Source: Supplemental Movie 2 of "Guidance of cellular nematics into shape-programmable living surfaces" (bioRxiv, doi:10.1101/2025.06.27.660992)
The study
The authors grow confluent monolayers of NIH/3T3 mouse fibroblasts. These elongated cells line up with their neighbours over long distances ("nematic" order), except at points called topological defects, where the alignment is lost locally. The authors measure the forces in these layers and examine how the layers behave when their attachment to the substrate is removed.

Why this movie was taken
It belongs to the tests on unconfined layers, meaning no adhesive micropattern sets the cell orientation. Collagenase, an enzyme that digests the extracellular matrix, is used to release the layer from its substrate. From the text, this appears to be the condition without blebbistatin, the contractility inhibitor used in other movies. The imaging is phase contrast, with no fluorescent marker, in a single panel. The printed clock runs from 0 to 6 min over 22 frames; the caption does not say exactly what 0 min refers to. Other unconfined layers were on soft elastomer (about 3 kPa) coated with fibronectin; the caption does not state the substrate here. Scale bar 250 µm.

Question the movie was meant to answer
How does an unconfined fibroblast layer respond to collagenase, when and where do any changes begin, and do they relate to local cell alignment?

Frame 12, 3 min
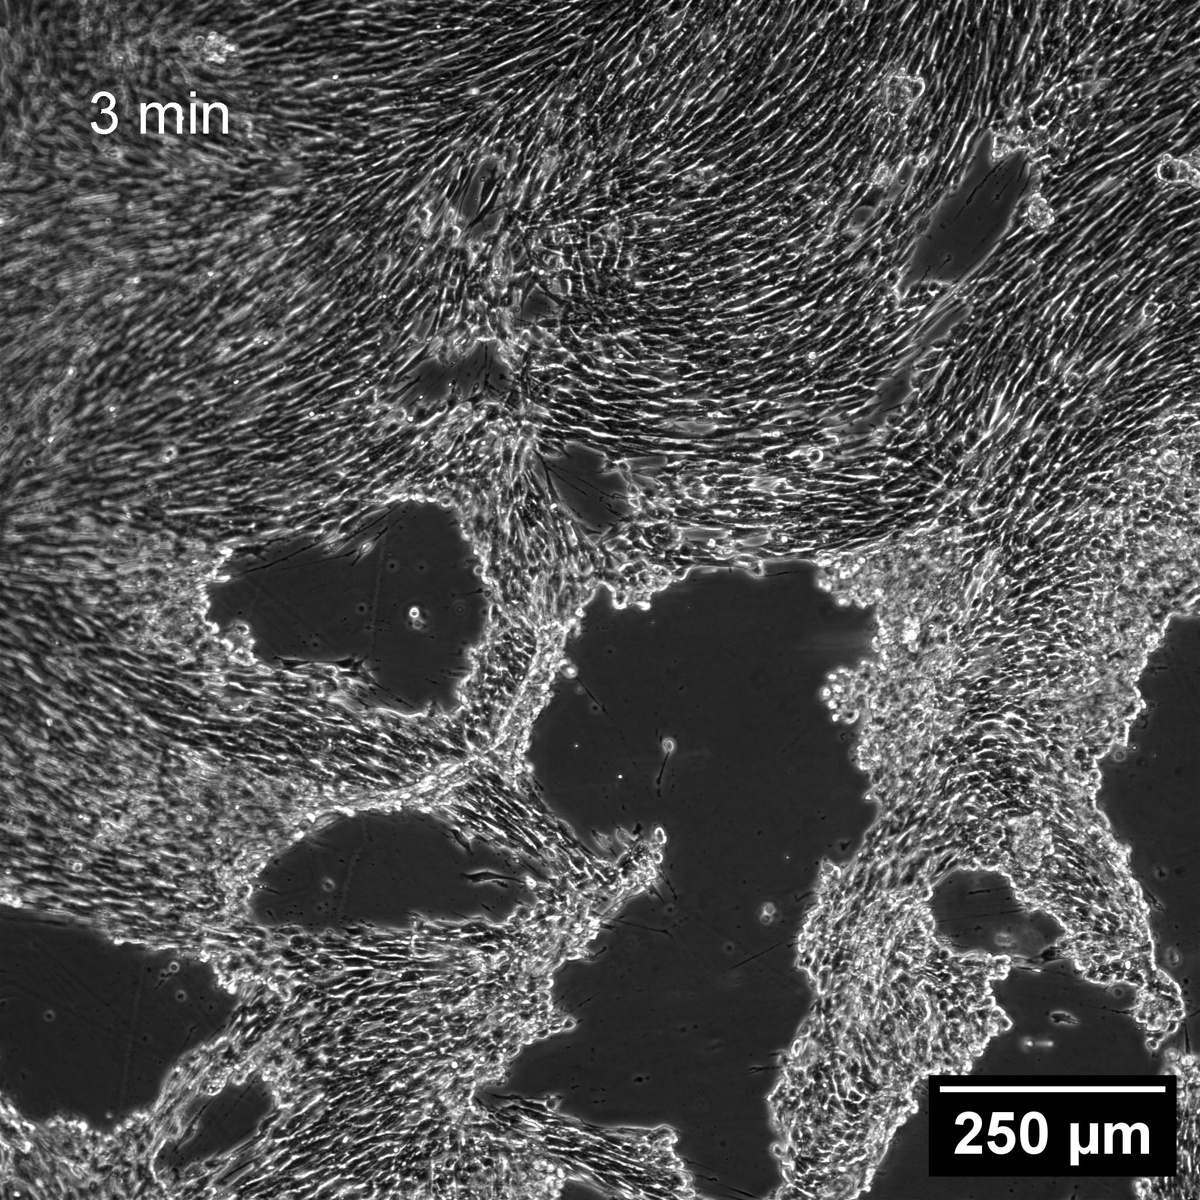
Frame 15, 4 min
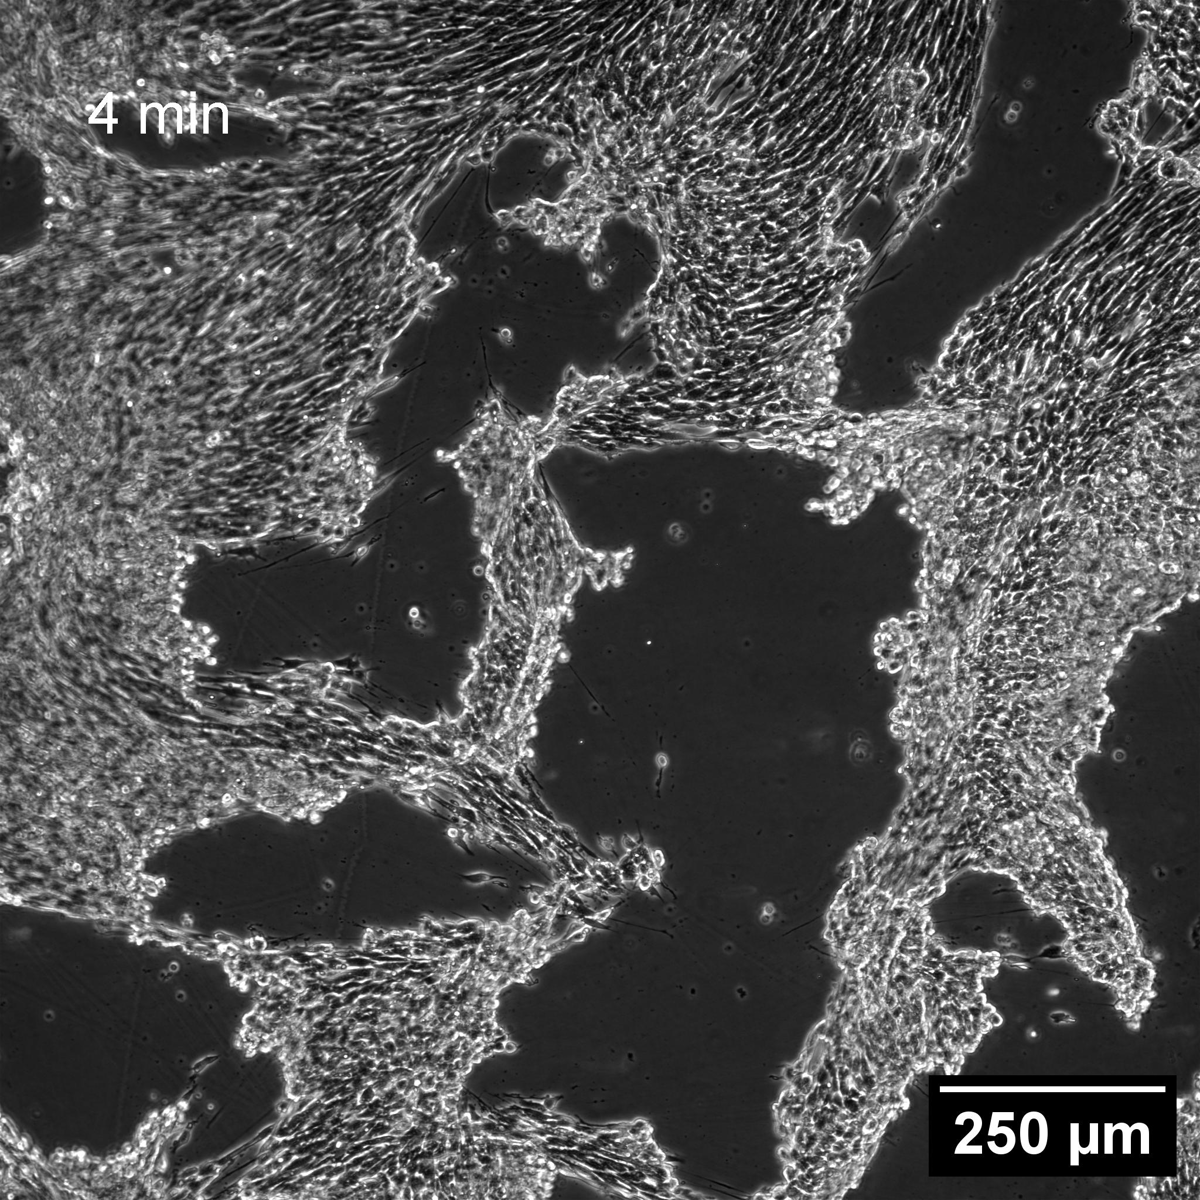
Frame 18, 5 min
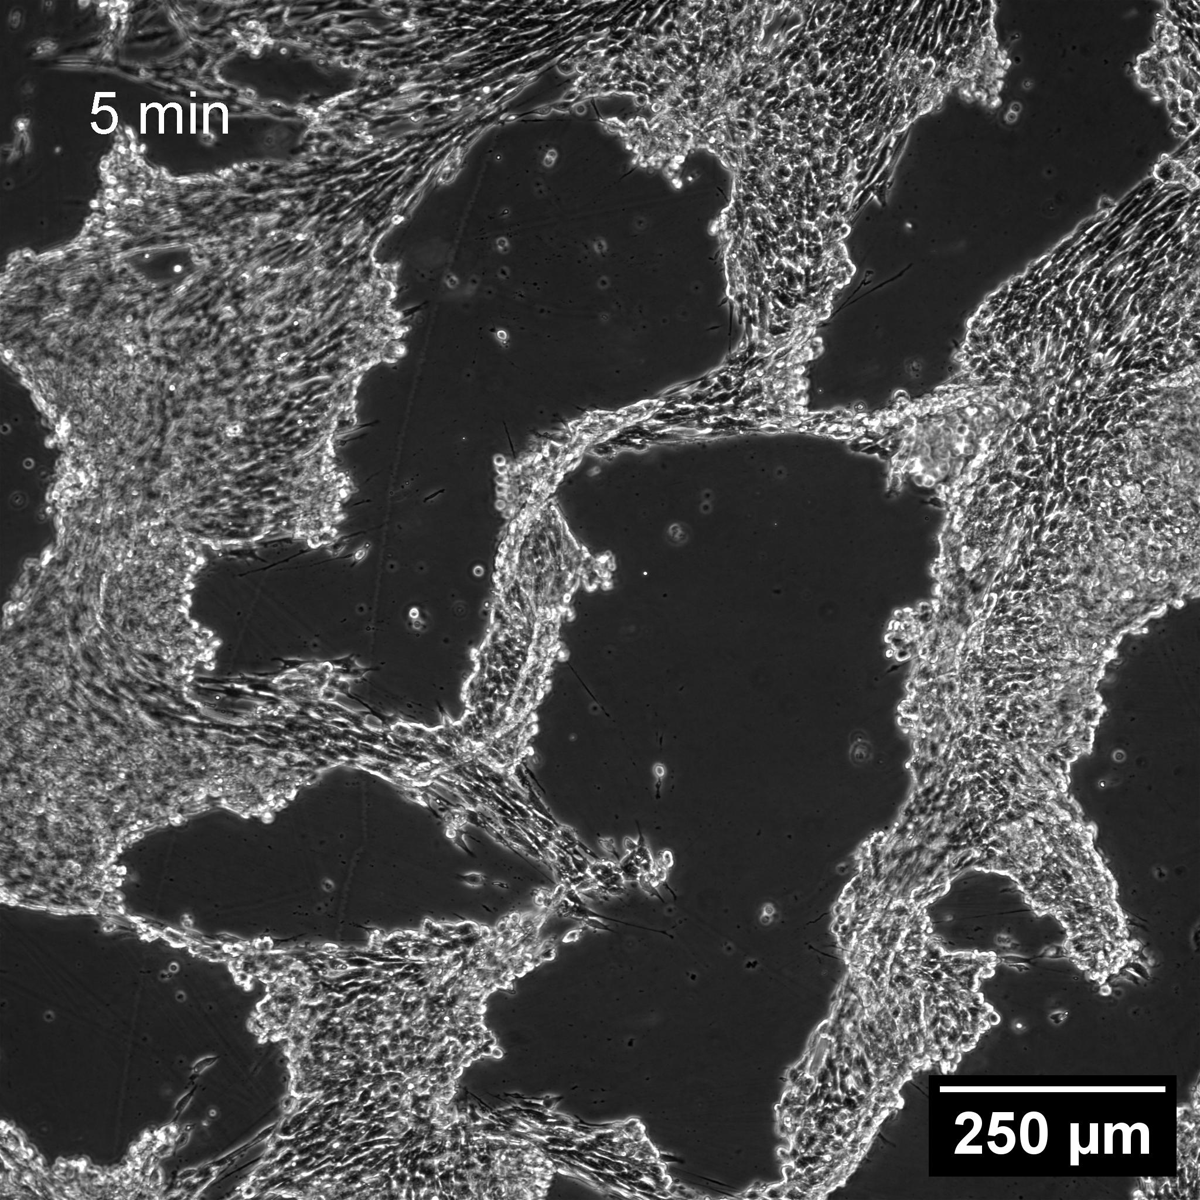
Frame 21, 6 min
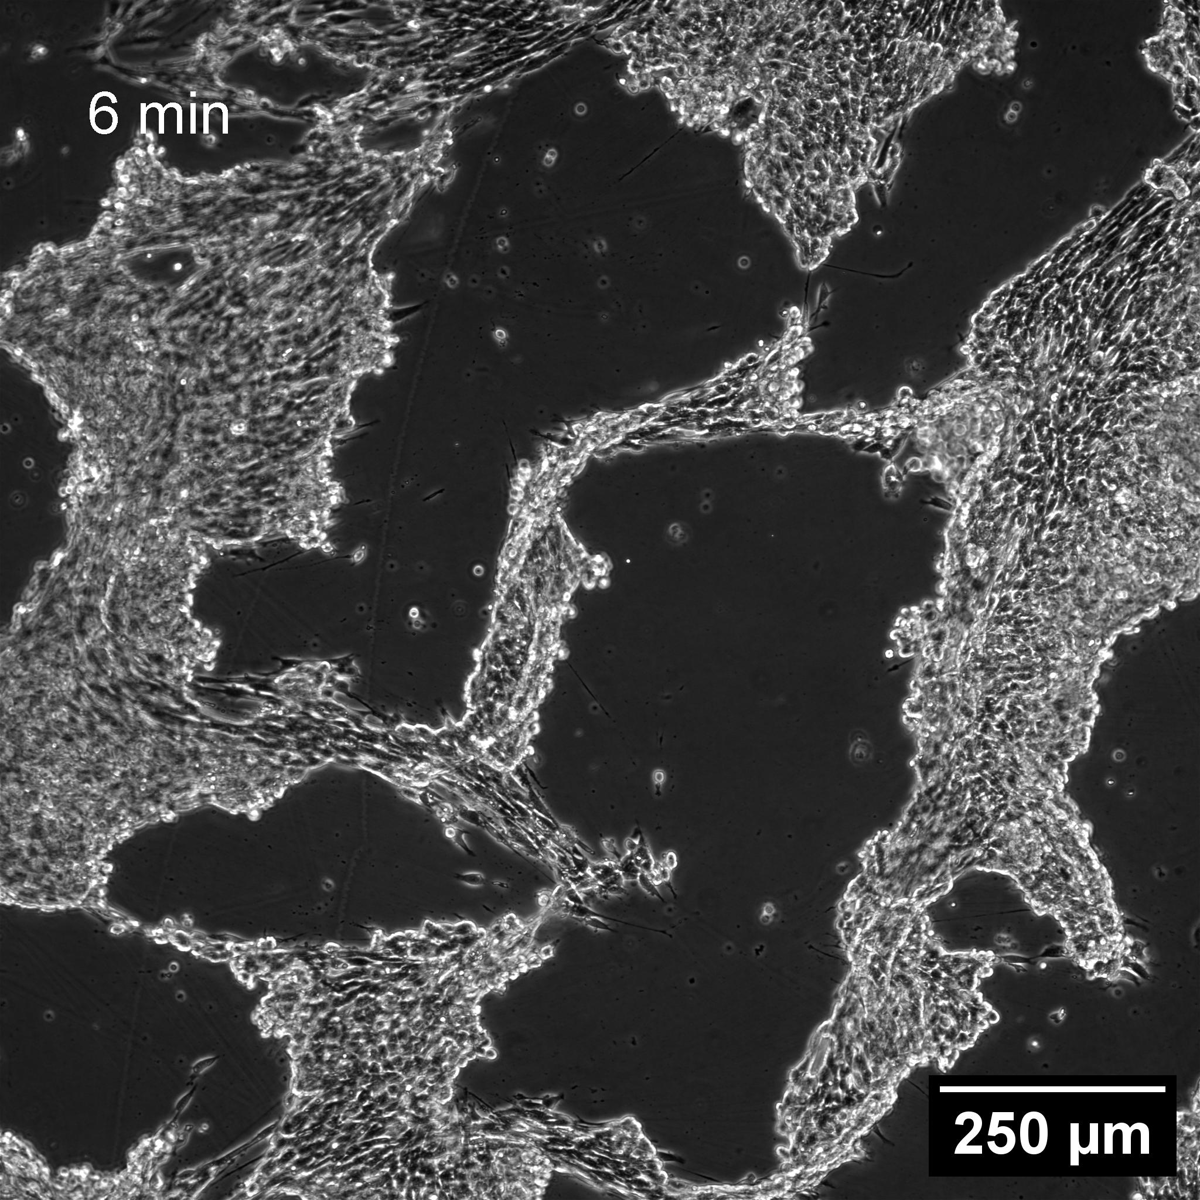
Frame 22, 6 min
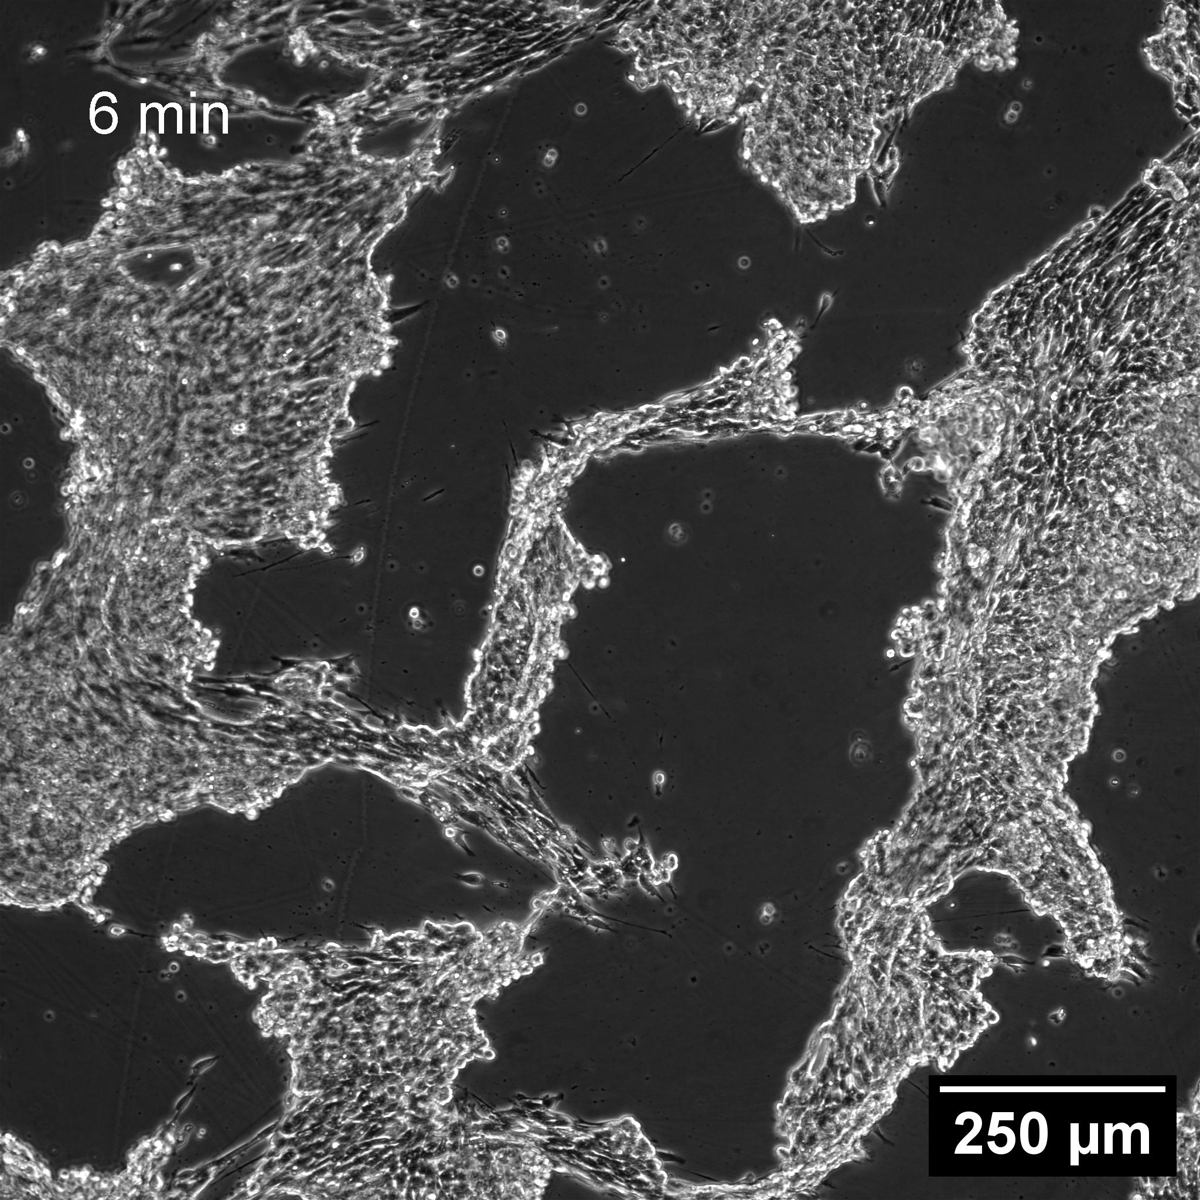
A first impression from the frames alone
A tongue cut across its cell axis keeps slender cells and hardly retracts for about 3 min. Seen: the tongue has had a free tip since about frame 12, with only a few rounded cells at the end. The tip stays in nearly the same place to frame 22, and the cells behind it stay slender and aligned, while other severed bundles spring back tens to hundreds of µm. Inference: the tongue is still anchored along its length, so anchorage is patchy at the scale of about 100 µm even deep inside the torn region. It also limits the idea that cells stay slender only in cords pulled from both ends: substrate anchorage seems enough. Low local contractility is an alternative.

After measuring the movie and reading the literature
A torn tissue strip stays stuck in place
When an enzyme tears a fibroblast sheet off its surface, one strip about 140 µm long stays put with stretched cells while the tissue beside it pulls back about 100 µm, probably because some of the strip's cells are still attached to the surface, although attachment itself was not tested.

The decisive tests, adhesion staining and a cut at the base, cannot be run here, so anchorage is inferred. The claim covers one strip in one movie.

Collagenase cuts the matrix holding a contractile fibroblast sheet to its gel. The sheet tears within minutes and loose tissue shortens. The first reader noticed one tongue that did not.

The stillness is real. From frame 12 to 22, about 3 min, landmarks along the strip shift no more than about 3.5 µm and its length changes about 1%. Gel debris drifts no more than 0.5 px, and the same tracker follows the adjoining mass retracting about 103 µm. The contrast with other tissue is graded, however. Of ten ends tracked, five were reliable; two moved under 10 µm and three moved 11 to 74 µm from frame 13. About 16% of tissue points move under 5 µm over frames 14-22.

The description needs correcting. The waist stays tied to the retracting mass by a thinning bridge to frame 22. Slender cells occupy only the stretch between base and waist; the free part beyond is cobblestone-like (coherency about 0.15 against 0.48) and was disordered before tearing. The movie does not show a free end keeping slender cells, so it is weak evidence against the idea that slender cells need pulling from both ends.

Residual attachment is the best account, about 80%. The tether is nearly perpendicular to the strip, so it cannot hold it lengthwise (inference). A forward process has a foot fixed within 1 px, and flat cells remain on bare gel beside the strip and in a second patch. An added test shows tissue behind the base moving about 17 µm towards the strip, falling to 3 µm at the base and near zero in the body. That favours holding within the body, although a slack strip could absorb the push, few points were tracked per position, and some points near the tip shifted outward. Low contractility or an end-held cord is not excluded.

Replication is poor: 0 of 5 other movies show such a strip. A blebbistatin-treated sheet lifts off whole; one of four islands keeps a stuck cell and feet.

The passages and figures examined do not mention stuck pieces. Fig. S8 shows the complement: detached cells lose anisotropy. Pinning of peeling NIH-3T3 sheets is already noted in PMC13274700. What is left is a tracked example and a caution: retraction in Movie S2 may mix tension with patchy attachment.

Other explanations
1. Low local contractility without residual anchorage (about 9%). For: no force measured; displacement among the 5 usable ends is graded. Against: fixed foot and spread cells on gel; cells stay elongated, whereas released sheets lose anisotropy (Fig. S8). 
2. Isometric cord held only by tissue or anchors at its ends (about 8%). For: slender cells exist only between the base junction and the tethered waist. Against: the tether is perpendicular; displacement from behind dies out within the strip. 
3. Recoil complete before frame 12 (about 2%). For: the tip moved earlier. Against: body landmarks moved only about 3-6 px from frame 6 to 12, with no shortening. 
4. Drift or tracking artefact (under 1%): debris moves no more than 0.5 px and the tracker recovers large motion.

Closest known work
Nearest: PMC13274700 (opened). NIH-3T3 sheets peeling from PDMS contract along the alignment axis and lose alignment; its methods say sheets 'get pinned at times' (its Figure S2, not viewed) and anchored cells are cut. Same: residual local anchorage in a peeling sheet of this cell line. Left as new: only a tracked example in a collagenase-torn layer, with cells still slender in the held part. 
PMC10165398 (opened): HeLa cells; partial adhesion loss triggers ROCK-dependent rounding, retraction-fibre tips slip under Accutase. Differs: single cells. 
PMC10008632 (opened): smooth muscle sheets open holes by brittle fracture; retracted aggregates can stay attached. Differs: spontaneous, slower, other cell type.

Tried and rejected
Drift from the 'big hole' box followed a moving isolated cell; the left-hole box was used. The lens-hole box shifted up to 2.5 px, also with an isolated cell in view. The first kymograph missed the strip's centre. Width is usable only at the 100 µm (62 to 59 µm) and 133 µm (52 to 56 µm) sections. Backward tracking of the tip before frame 12 is unreliable. Five of ten ends in the census failed the forward-backward check. Eight searches found no pinned aligned strip in a collagenase-torn fibroblast layer; open-access only, so weak evidence of absence.

